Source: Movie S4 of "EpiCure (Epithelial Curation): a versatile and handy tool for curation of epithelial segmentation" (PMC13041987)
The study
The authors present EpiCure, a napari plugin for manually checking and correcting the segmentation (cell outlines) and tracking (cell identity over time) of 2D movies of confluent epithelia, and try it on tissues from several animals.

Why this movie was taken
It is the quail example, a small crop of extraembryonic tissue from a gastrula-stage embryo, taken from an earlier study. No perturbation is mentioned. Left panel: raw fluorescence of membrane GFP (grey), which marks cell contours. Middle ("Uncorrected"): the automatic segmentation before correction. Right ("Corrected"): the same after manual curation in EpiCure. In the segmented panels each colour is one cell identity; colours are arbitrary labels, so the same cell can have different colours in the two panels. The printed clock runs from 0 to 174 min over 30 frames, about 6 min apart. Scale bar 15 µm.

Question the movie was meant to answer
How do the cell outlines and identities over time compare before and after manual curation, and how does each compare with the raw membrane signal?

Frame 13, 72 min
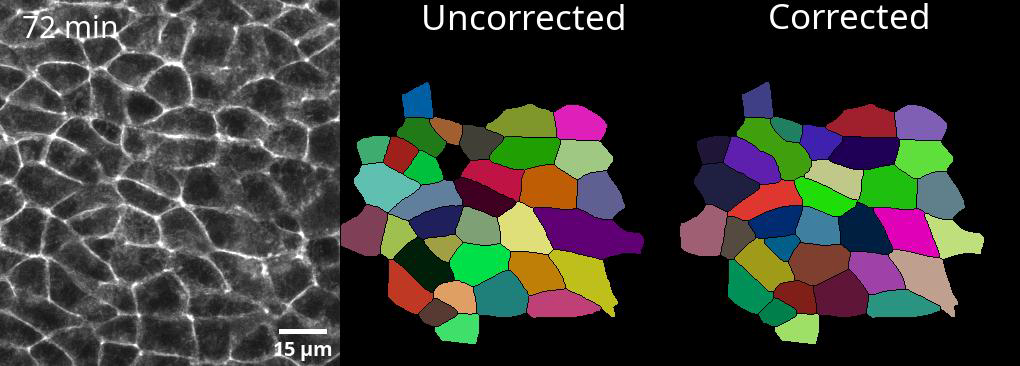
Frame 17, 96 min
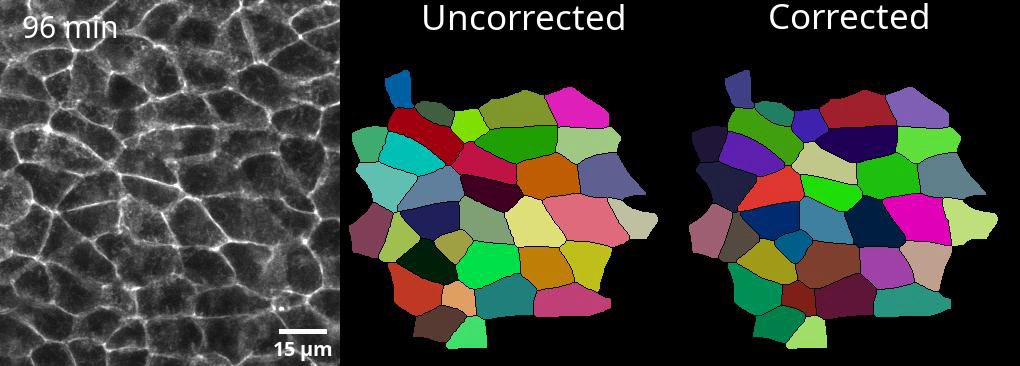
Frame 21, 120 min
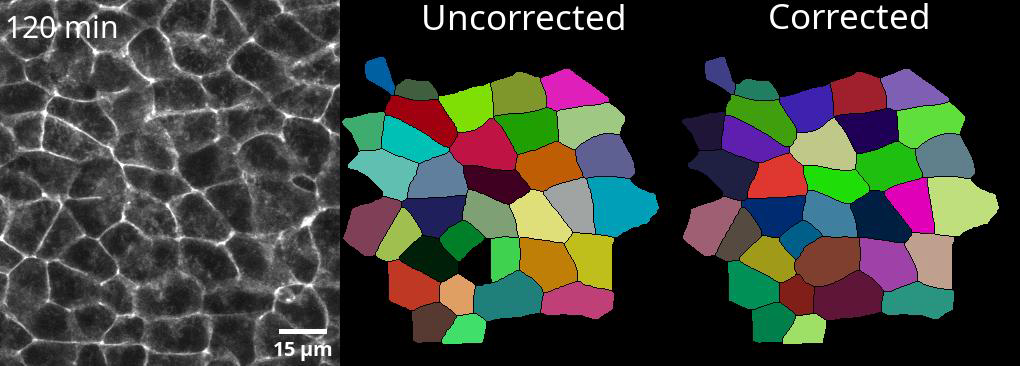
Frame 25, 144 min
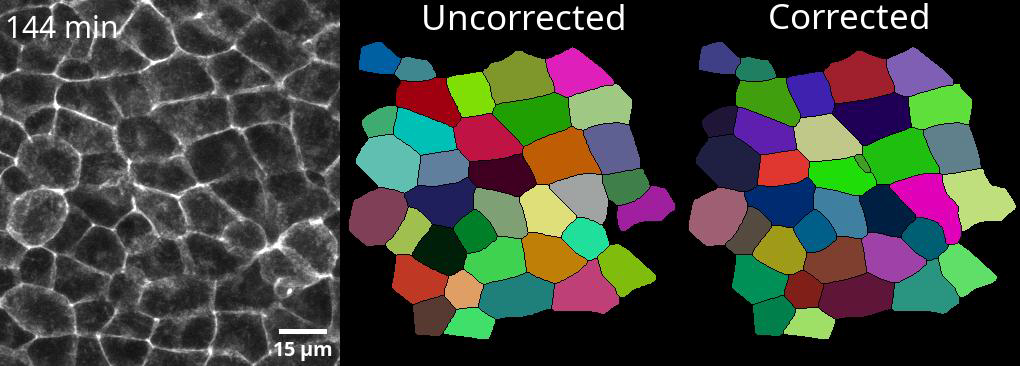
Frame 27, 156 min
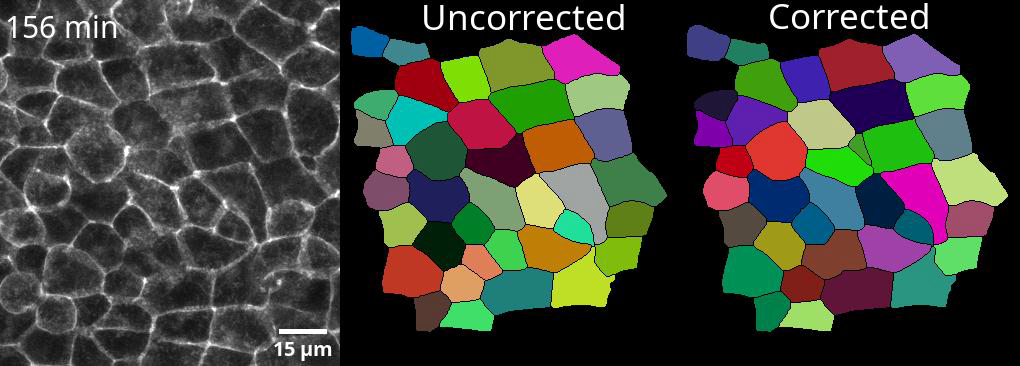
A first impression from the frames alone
A new cell surface opens on the junction that a neighbour exchange had just created. Seen: two cells lose their contact at a four-cell vertex around 66-72 min, and the flanking cells make a new contact by 78-84 min. From 132 min the small inserted surface appears on that same new contact. It lengthens until, by 174 min, it occupies most or all of the contact. The notes describe the exchange and the insertion but do not link them. Inference: remodelled, immature junctions may be weak sites where a hidden or narrow-apex cell can emerge. Alternatively, the 'four-cell vertex' already contained an unresolved tiny apex, so the exchange was an early stage of insertion. Basolateral cells are known to emerge at vertices in other epithelia (for example frog skin). The inserted cell's outline is only partly visible in the raw signal.

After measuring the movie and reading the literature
New quail cell surface, or a tilted wall?
In a sheet of quail cells, a hazy wedge opens between two cells that had become neighbours within the previous hour or so and the human curator drew it as a new cell, but one of its walls is missing from the image until the last frame, and this single case gives no evidence that the neighbour change caused it.

Two tests decide this finding. Is the inserted surface a cell with two walls? The image answers no until the last frame. Do insertions prefer junctions made by a recent exchange? That cannot be tested with one site, and the little that can be counted does not favour it.

What is seen: the beige and navy cells lose their contact by 66 min. The two green cells flanking it meet from 72 min and share a secure contact from 96 min; the raw membrane agrees. Through 126 min that contact is a single membrane in the raw signal. From 132 min a hazy wedge opens at its upper end, beside the vertex with the beige cell, and the curator draws a new cell there. It grows from about 8 to 54 um2 and by 162-174 min the two green cells no longer touch in the map. So the sequence is right and the wedge is a real change in the image.

What is not seen is the wall between the wedge and the bright green cell. It scores below 4.1 in 7 of 8 frames, a level reached by only 18 of 457 other curated edges in those frames; it becomes weakly visible at 174 min. The early line may be hidden beside the bright neighbouring membrane, and the test does miss some real walls. The wedge stays brighter than both neighbours and never gains a dark core. The automatic segmentation gives it to the bright green cell. A rounded upper outline and a clear wall towards the beige cell favour a genuine cell. I put a real narrow-apex cell at 45% and a slanted membrane at 40%.

The causal idea adds a junction weakened by the exchange. About one contact in five at 102-126 min was absent in the first 36 min (13 of 60; 11 of 53), or 12% by length. A single wedge on such a contact is ordinary coincidence. Two other interior cells appeared in the patch; neither lies clearly on an exchange-made contact, and one is ambiguous within noise.

The source paper describes no such event, names membrane signal quality as this movie's challenge, and shows in fly tissue that faint junctions create false events. In frog skin, 147 of 168 insertions at high-fold vertices coincide with junction collapse, driven by the inserting cell. All that could be new here is the bird tissue and the 36-60 min delay, on one site. The original quail study could not be found. Z-stacks and full-field counts would be needed; origin, mechanism and cause remain untested.

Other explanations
1) Oblique BG-MG membrane or cell overlap, no new cell: about 40%. For: one missing wall, haze about twice MG and 1.2-1.9 times BG, automatic segmentation assigns the area to BG, sharpness falling late. Against: rounded indentation of the beige cell, two flanking peaks at frames 27 and 30 (80/89, 84/100).
2) The new junction is a weak site that lets a hidden cell out (the first reader's main idea): about 5%. For: the order exchange then wedge, n = 1. Against: base rate 12-21%, 0 of 2 other appearances on such a contact, start at a vertex.
3) Unresolved apex already under the four-cell vertex, exchange as early insertion: about 7%. For: precedent in frog skin. Against: single membrane with no wedge at frames 16-22; 36-60 min gap. Needs z-stacks, not available.
4) Division product: about 3%. BG and MG are tracked through all 30 frames and no rounding was seen in them.

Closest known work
Nearest, opened: PMC9616887. Xenopus multiciliated cells insert at vertices: 6.6% threefold, 57.1% fourfold, 36.2% higher; 87% (147 of 168) of insertions at high-fold vertices coincide with a T1-like junction collapse, driven by pulling of the inserting cell. Same: emergence of a cell next to a collapsing junction. Differs: here the exchange completes and the wedge appears 36-60 min later; no separate label identifies the inserting cell. What would be left as new is only the avian tissue and the delay, each with n = 1.
Opened in passages: PMC11785533, chick area opaca review: ectoderm a single layer at HH5; no exchange-linked insertion in those passages.
Not opened, abstracts only: PMC12274442, apical emergence in Xenopus; PMC4865533 and PMC3744077, radial intercalation in frog and zebrafish epiboly.

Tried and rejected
Brightness-based components merged all cells; replaced by colour prototypes and a watershed. The 'ins' columns of a check picked a distant same-coloured cell and are void. Inserted-cell ridges of a check are void (mask included borders); replaced by checks.
Other appearances: track 34 emerges near a steel-gold contact that is mostly 0, with 3.4 um in one frame. Track 27 emerges where red-gold shrinks (3.9, 0, 2.9, 0.2, 0 um, frames 1-5). In a check a rose-gold contact of 1.5 and 0.7 um shows at frames 4-5, just before track 27 appears, which would favour an exchange link; it is 0 in a check and within noise. So 0 of 2 clear, 1 of 2 ambiguous. Both appear too early (frame 6-7) to have a long history. 
The positive control is imperfect: track 34's brown-side edge scored -0.1 and 0.9 in two of four frames, so a real wall can be missed; 41 of 457 curated edges score below 8.
Contact lengths differ between the two methods by 2-4 um in single frames.

